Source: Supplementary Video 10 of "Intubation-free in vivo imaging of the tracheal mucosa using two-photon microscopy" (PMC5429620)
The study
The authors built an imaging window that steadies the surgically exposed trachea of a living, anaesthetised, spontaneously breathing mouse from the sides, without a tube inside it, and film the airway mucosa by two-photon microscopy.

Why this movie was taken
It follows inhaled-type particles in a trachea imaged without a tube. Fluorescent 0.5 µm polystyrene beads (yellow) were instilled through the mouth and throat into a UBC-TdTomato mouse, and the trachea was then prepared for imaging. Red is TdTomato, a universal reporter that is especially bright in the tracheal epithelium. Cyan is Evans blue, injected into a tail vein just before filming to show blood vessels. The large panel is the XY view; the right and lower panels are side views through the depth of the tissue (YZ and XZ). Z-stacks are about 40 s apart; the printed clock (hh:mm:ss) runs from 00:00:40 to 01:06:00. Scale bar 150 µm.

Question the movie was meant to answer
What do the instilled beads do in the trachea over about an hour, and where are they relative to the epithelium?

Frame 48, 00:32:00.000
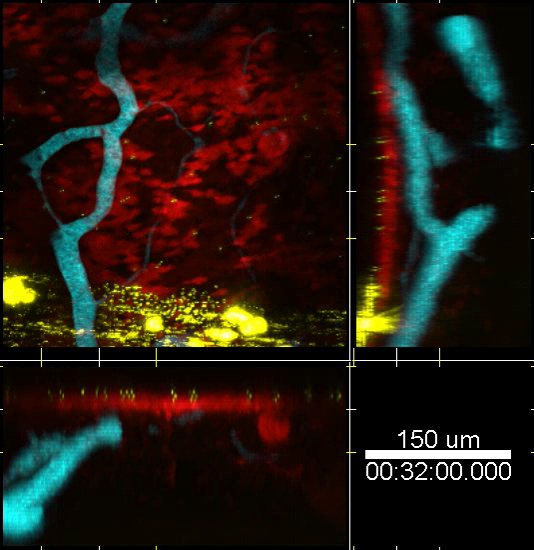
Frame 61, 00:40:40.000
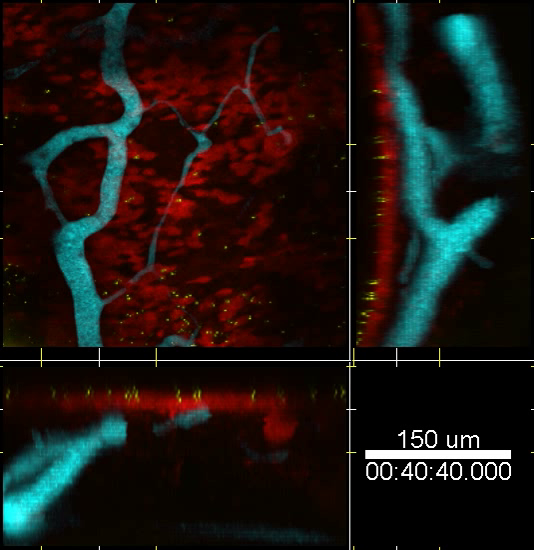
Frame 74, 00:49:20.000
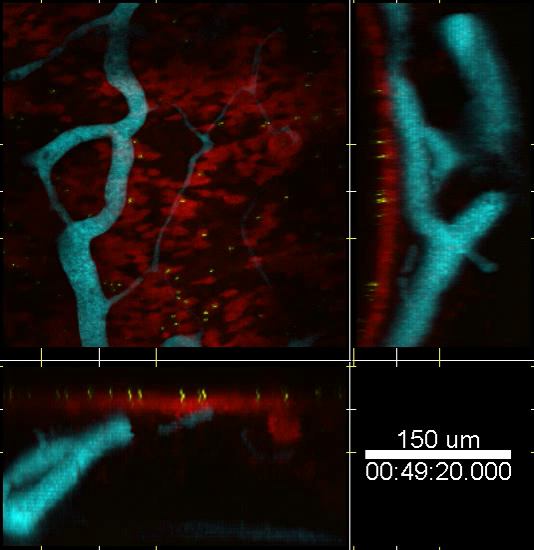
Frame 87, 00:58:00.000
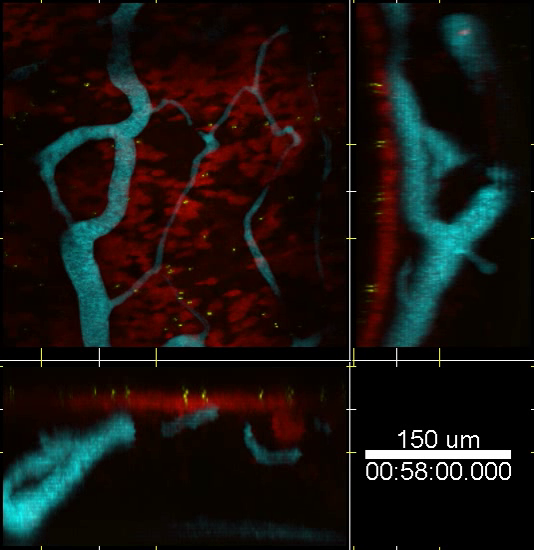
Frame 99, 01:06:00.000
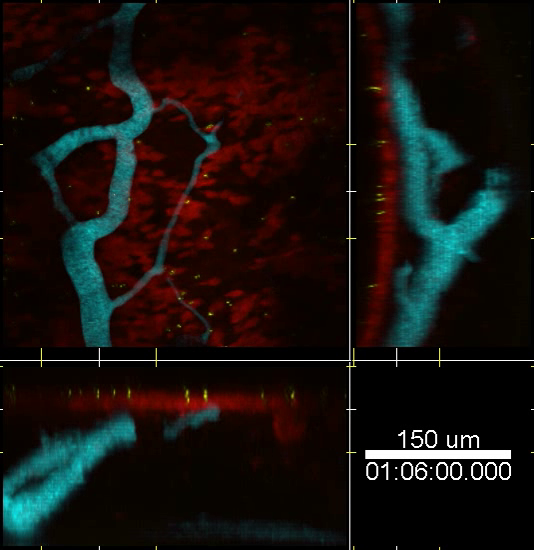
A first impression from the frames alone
Evans-blue-free gap creeps through one capillary and seems to pass into the next. Seen: from about 46:00 a dye-free segment with dye on both sides moves along the arch at roughly 4-5 µm/min and reaches the far junction by about 01:00:00. A similar gap then opens in the next branch, and the vessels beyond lose dye by 01:04:40. Known: free capillary flow is orders of magnitude faster, and a crawling leukocyte typically moves at about this speed. Inference: a single slow body excludes plasma and may choose a branch at a junction, rerouting local plasma. This is not part of the bead question and would be a link between one cell-sized object and local perfusion.

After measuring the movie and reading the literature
Slow dark gap creeps through a tracheal capillary
In one living mouse's windpipe, a roughly cell-length dye-free gap crept along one capillary at about 5 µm per minute and a gap then appeared in the next branch, but what the gap is, and whether it changed blood supply beyond it, was not tested.

What the gap is was not tested: no blood cell was labelled, the red reporter shows nothing in it, ECFP in a similar gap in Video 1 is inconclusive, and flow cannot be measured from stacks 40 s apart.

What is seen is clear. Evans blue outlines a small capillary loop below the epithelium. Late in the movie one stretch of an arched capillary lacks dye, and that stretch moves. Drift-corrected kymographs show one diagonal from frames 68-71 to frame 90: 4.97 ± 0.27 µm/min, median length 10 µm, dye before and behind. It speeds up slightly, from 4.3 to 5.8 µm/min. The first reader's times and speed are right.

At frame 90 the gap reaches the wide junction; at frame 91 a gap is at the entry of the next branch, its trailing edge then moving at 6.3 ± 0.9 µm/min. This is one event. The body is not seen in the junction and would have crossed it about five times faster than it crawled, so one body is likely, not shown.

A lumen-filling leukocyte is the leading reading, at about 55%. Cell-like length and a pace little altered by network dye changes (frames 74-77) favour it. A passive plug in nearly stagnant blood remains a serious rival: dye fronts in the same network also creep at 4-10 µm/min. A left-limb gap that seemed to reverse is missing in between (frame 85) and is not counted.

The link to perfusion is not supported. Vessels beyond the gap empty at frames 97-98 while arch and junction stay full, as a plug would produce. But two of the three wide dye losses came without the gap in the branch, and dye recovered by frame 96 with the gap already there. A network supply change explains more.

One of four other movies examined shows a comparable gap: Video 1, another reporter mouse and dye, at about 30 µm/min. That is six times faster, so a common mechanism is doubtful, and the connecting branch dims before the gap arrives.

The paper does not report it; Fig. 3b stops at 40 min. The nearest opened work shows labelled neutrophils crawling in skin capillaries with plasma occlusion (PMC4192594) and branch choice at capillary bifurcations (PMC7220926). What is left as new is one unlabelled tracheal example, worth a labelled repeat with line scans.

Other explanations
1) Passive plug (packed red cells, stuck leukocyte, clump) pushed in nearly stagnant blood, about 35%. For: creeping dye fronts, recurrent network dye loss, fast node crossing, different speed in Video 1, no red signal. Against: little change of pace through frames 74-77, though dye level is not a flow measurement. 2) Two separate bodies at the junction, about 30% under either identity. For: not seen in the node, five-fold jump. Against: consecutive-frame hand-over, similar trailing speeds. 3) Fold, local constriction or focus loss, <5%: the gap travels about 65 µm along a registered vessel and dye refills behind it. A slow travelling constriction is not formally excluded. 4) Movie artefact, <2%: no repeated frames, green and blue agree. 5) For the late dye loss: network supply change, about 65%. For: 2 of 3 losses occurred without the travelling gap in the branch; recovery at frames 94-96 with the gap present; the deep vessel in the YZ view goes dark by frame 90. Against: at frame 97 only the far side of the gap empties, as a plug would produce.

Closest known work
Nearest, opened: PMC4192594. Labelled neutrophils, elongated like sausages, crawl back and forth inside skin capillaries <10 µm, with and against flow, and capillaries are occluded to FITC-albumin. Same: slow movement inside capillaries and plasma exclusion. Differs: labelled cells, S. aureus bead, skin; fewer than one crawling cell per 10 capillaries with sterile beads. Opened: PMC7220926. Neutrophils choose branches at capillary bifurcations and raise resistance in narrow channels; pairs of cells, lymph node and liver, infection or damage, microfluidics. Search results only, not opened: PMC3898614, PMC8485030, PMC5742122 (patrolling monocytes), PMC10495839, PMC8962364 (brain capillary stalls), PMC4152173 (tracheal venule leukocytes). Left as new: only a tracheal, unlabelled, one-event example of a gap arriving at and probably passing a junction, plus one faster gap in Video 1.

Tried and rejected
Fold/focus/drift: blue and red registrations agree. Repeated frames: none. Red body in the gap: not detected; overlying epithelium and video chroma limit sensitivity. Earlier gap at the branch entry: no sustained one before frame 91. Plug as cause of dye loss: not supported; 2 of 3 losses came without it, and in Video 1 the connecting branch dims (1.07 -> 0.86 at frame 44, 0.62 at 47) before the gap reaches the junction near frame 50. Left-limb reversal: withdrawn as evidence of a crawling cell because the gap is absent at frame 85 and weak at 87. Not run: permutation control for ECFP (call budget spent); red-cell line scans (data lacking).

